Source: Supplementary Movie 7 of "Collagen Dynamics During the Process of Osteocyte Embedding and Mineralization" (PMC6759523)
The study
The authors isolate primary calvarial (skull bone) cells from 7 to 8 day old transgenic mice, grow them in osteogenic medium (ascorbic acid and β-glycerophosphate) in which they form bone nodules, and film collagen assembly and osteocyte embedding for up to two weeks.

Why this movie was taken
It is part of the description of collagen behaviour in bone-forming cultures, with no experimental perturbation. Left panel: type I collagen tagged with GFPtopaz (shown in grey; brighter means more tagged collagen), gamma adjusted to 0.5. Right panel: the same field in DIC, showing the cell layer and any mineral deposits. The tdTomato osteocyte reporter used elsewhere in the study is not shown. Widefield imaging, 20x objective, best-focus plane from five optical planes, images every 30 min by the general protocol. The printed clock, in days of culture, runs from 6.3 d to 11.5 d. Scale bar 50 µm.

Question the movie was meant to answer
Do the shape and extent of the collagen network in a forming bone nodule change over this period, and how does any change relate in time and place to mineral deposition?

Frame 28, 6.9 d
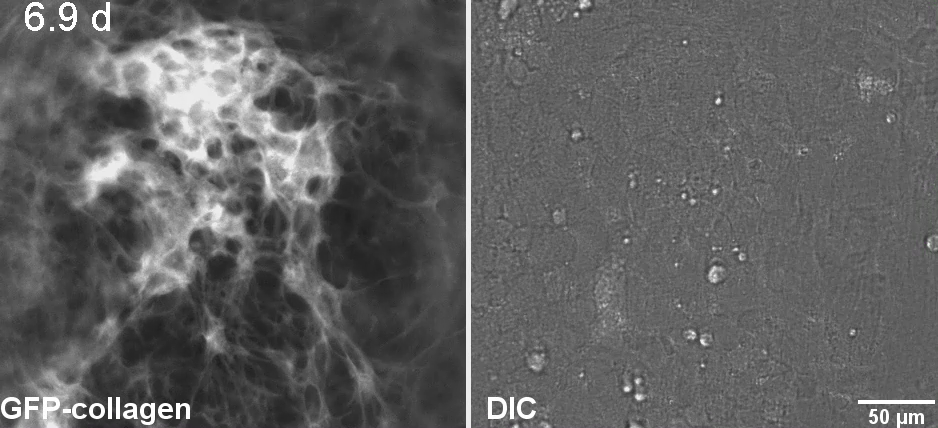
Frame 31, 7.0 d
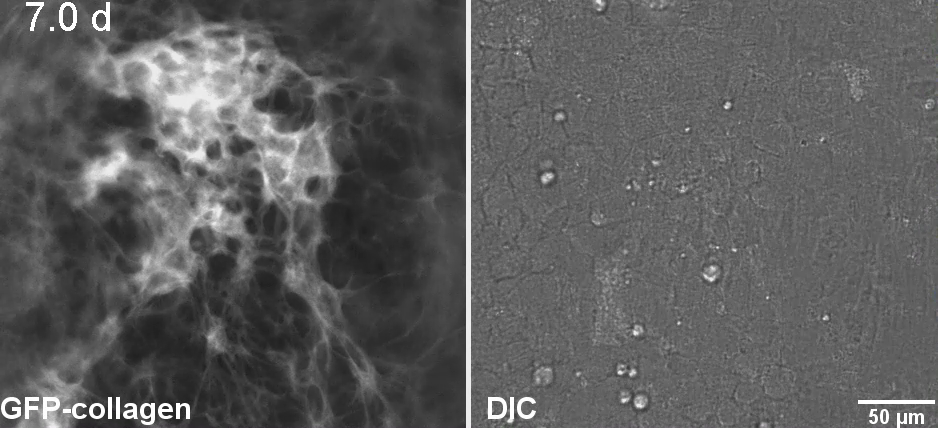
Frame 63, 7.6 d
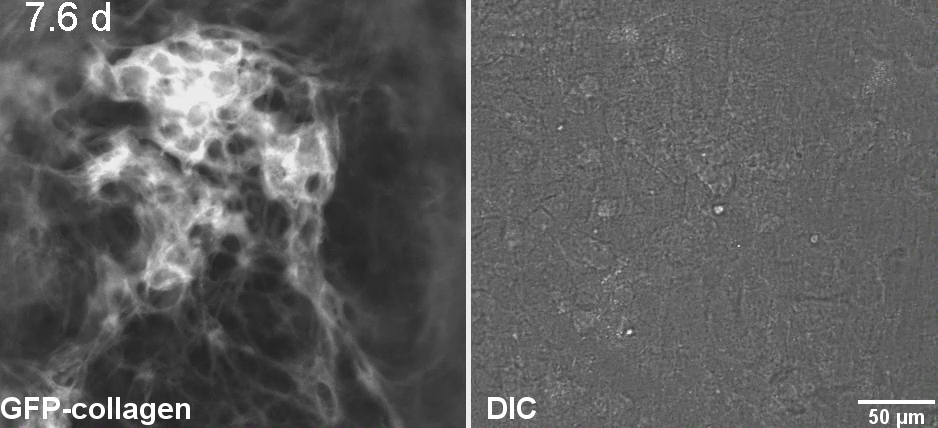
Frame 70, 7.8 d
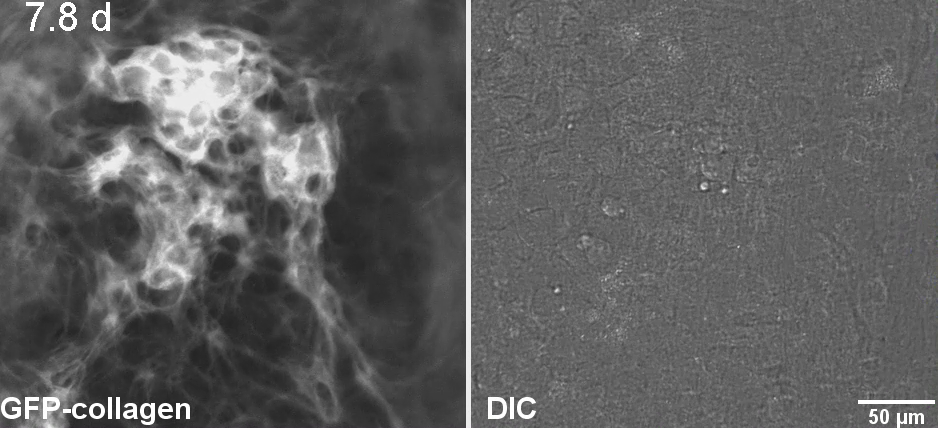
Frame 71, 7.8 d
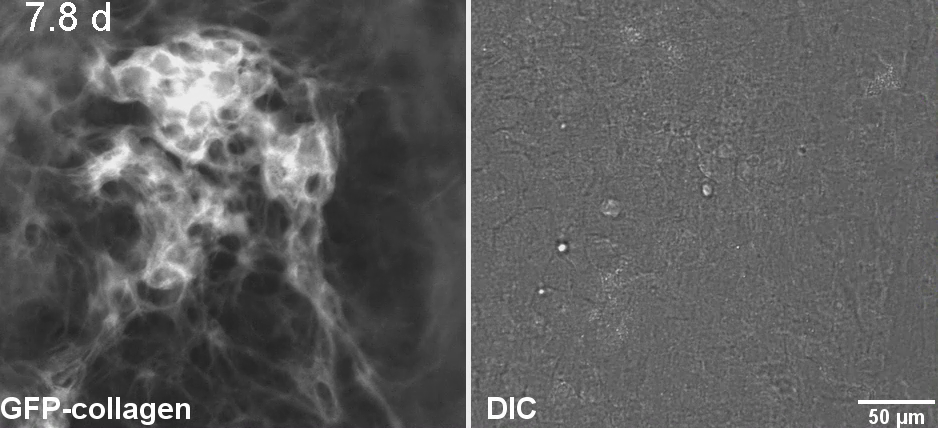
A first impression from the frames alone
Scaffold contraction may proceed by a sudden coordinated rearrangement at about 7.2 to 7.4 d. Seen: between frames 43 and 51 (about 4 h) the oblique slit becomes sharply defined, the open mesh at the flank's end is reorganised into a compact ring, and the lobe changes from a mesh with a trailing strand into a compact mass. The sampled intervals on either side (36 to 43, 51 to 63) change much less. Inference: cells may load the network until a strand or attachment yields, so separated regions recoil together. This would be stepwise, not steady, traction. A switch in the chosen best-focus plane is the main alternative, because it could also change several structures at once. The printed clock shows no obvious gap.

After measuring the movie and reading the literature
No sudden collagen recoil at day 7.2
In the one bone nodule filmed, the supposed sudden recoil of the collagen scaffold at about day 7.2 to 7.4 is not seen: followed half hour by half hour, the scaffold changes gradually and is barely shrinking in those hours.

A collagen scaffold that cells keep under tension could yield suddenly, and separated parts would then recoil together. The first reader suspected this at about 7.2 to 7.4 days, when a slit, a ring and a lobe seemed to change at once. Two tests are out of reach: the five original planes are not available, and nothing was cut or inhibited. What follows is one nodule in one selected plane.

The change is not sudden. The slit is visible by frames 22 to 36, the compact loop by 29, and the lobe is filled by 36 to 43. From 43 to 58 the slit's upper end narrows and the loop draws in by small steps. None of 13 tracked junctions makes a jump in 43-51, although the same test flags 5 of 13 at step 36-37, a shared shift without contraction. A grid of 276 scaffold points shrank by 0.19% per hour in frames 36-43 but only 0.04% in 43-51 and 0.02% in 51-58, so the suspected window is a near-plateau. The left lobe expands while the others nearly stop. One-frame contractions of 0.25 to 1% put into the movie were recovered.

Some measurements lean the other way. The slit and ring patterns change modestly more than in 36-43 after motion is removed, though the ring's change is larger still in 51-58. The fastest-moving tenth of the scaffold moves somewhat more, and brightness rises 3% at frames 46-51. These may explain why the sampled stills looked different; their cause is untested, and a small focus contribution is possible.

The reader was right that contraction is not constant. It quickened after about frame 15, peaked at 27-28, faded by 43 and resumed after about 77. The peak lies beside a brightness drop near 6.85 d, close to a spike the authors link to medium change. Of five probable medium changes measured in three movies, two show shrinkage and three do not, or reverse, so no rule follows. Videos 3 and 5, at roughly matched age, have no contraction step apart from one at a brightness drop.

The authors already report compaction before mineral, with Movie 7 and Figure 3B, without kinetics. Fast contraction followed by a plateau is known from fibroblast gels. The sudden recoil is not real as far as one plane can show. The episodic course is a weak lead from one nodule; it needs the planes, more nodules and shifted medium changes.

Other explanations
(1) Best-focus switch as main cause at 43-51: about 8%. Sharpness stays 6.8-7.2 with no break; cannot be excluded as a small contribution because the planes are not available.
(2) Load-and-yield recoil in 43-51: about 2%. For: a few regions move or change pattern slightly more. Against: 0 of 13 junctions jump, no shared contraction, left lobe expands.
(3) Local pulling on single fibres: compatible with the modest pattern changes and with +1 to +2% per frame strain in the right strand at several steps near 48-53; it would be part of the gradual remodelling above.
(4) A step elsewhere: step 36-37 is a shared shift (5 of 13 junctions) without contraction (+0.07%). The largest contraction step is 27-28 (-0.73 to -0.83%), next to brightness drops at 27 and 28, near 6.85 d, where Figure S1A has a spike linked by the authors to medium change. Of 5 probable medium changes with strain measured, 2 show lasting or unreversed shrinkage (Movie 7 frame 27-28; Video 5 frame 92), 3 do not (Movie 7 near 124, reversed, and near 225; Video 3 near 136). No rule is shown; handling or optics may cause it.

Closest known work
PMC6759523 (source, opened): same nodule and pre-mineral compaction; no kinetics, no sudden step.
PMC2764386 (passages opened), nearest on kinetics: fibroblasts in collagen gels give rapid early matrix displacement and force, then a plateau; preformed gels over hours, not bone nodules.
PMC7537788 (passages opened): automated time courses of collagen microgel contraction; no local strand events.
PMC12012225 (passages opened): tagged collagen in Saos-2 cells, fibrils zipper and straighten as if under tension; single fibrils, no tissue-wide recoil.
PMC6498124, PMC6478854: abstract openings only, background.
Left as new: only a strain time course for one already-published compacting nodule.

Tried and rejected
Drift or a cut at 43-51: shifts <=0.15 px, no discontinuity. Coordinated regional strain: not found. Synchronous junction jumps: 0 of 13 in 43-51, while the test flags 5 of 13 at 36-37. Insensitive method: rejected by inserted contractions and skip, gain and blur controls. Medium change as a repeatable trigger: 2 of 5 only. The earlier raw motion screen of Videos 3 and 5 was not stage-matched and picked up fast early motion; replaced by a check.

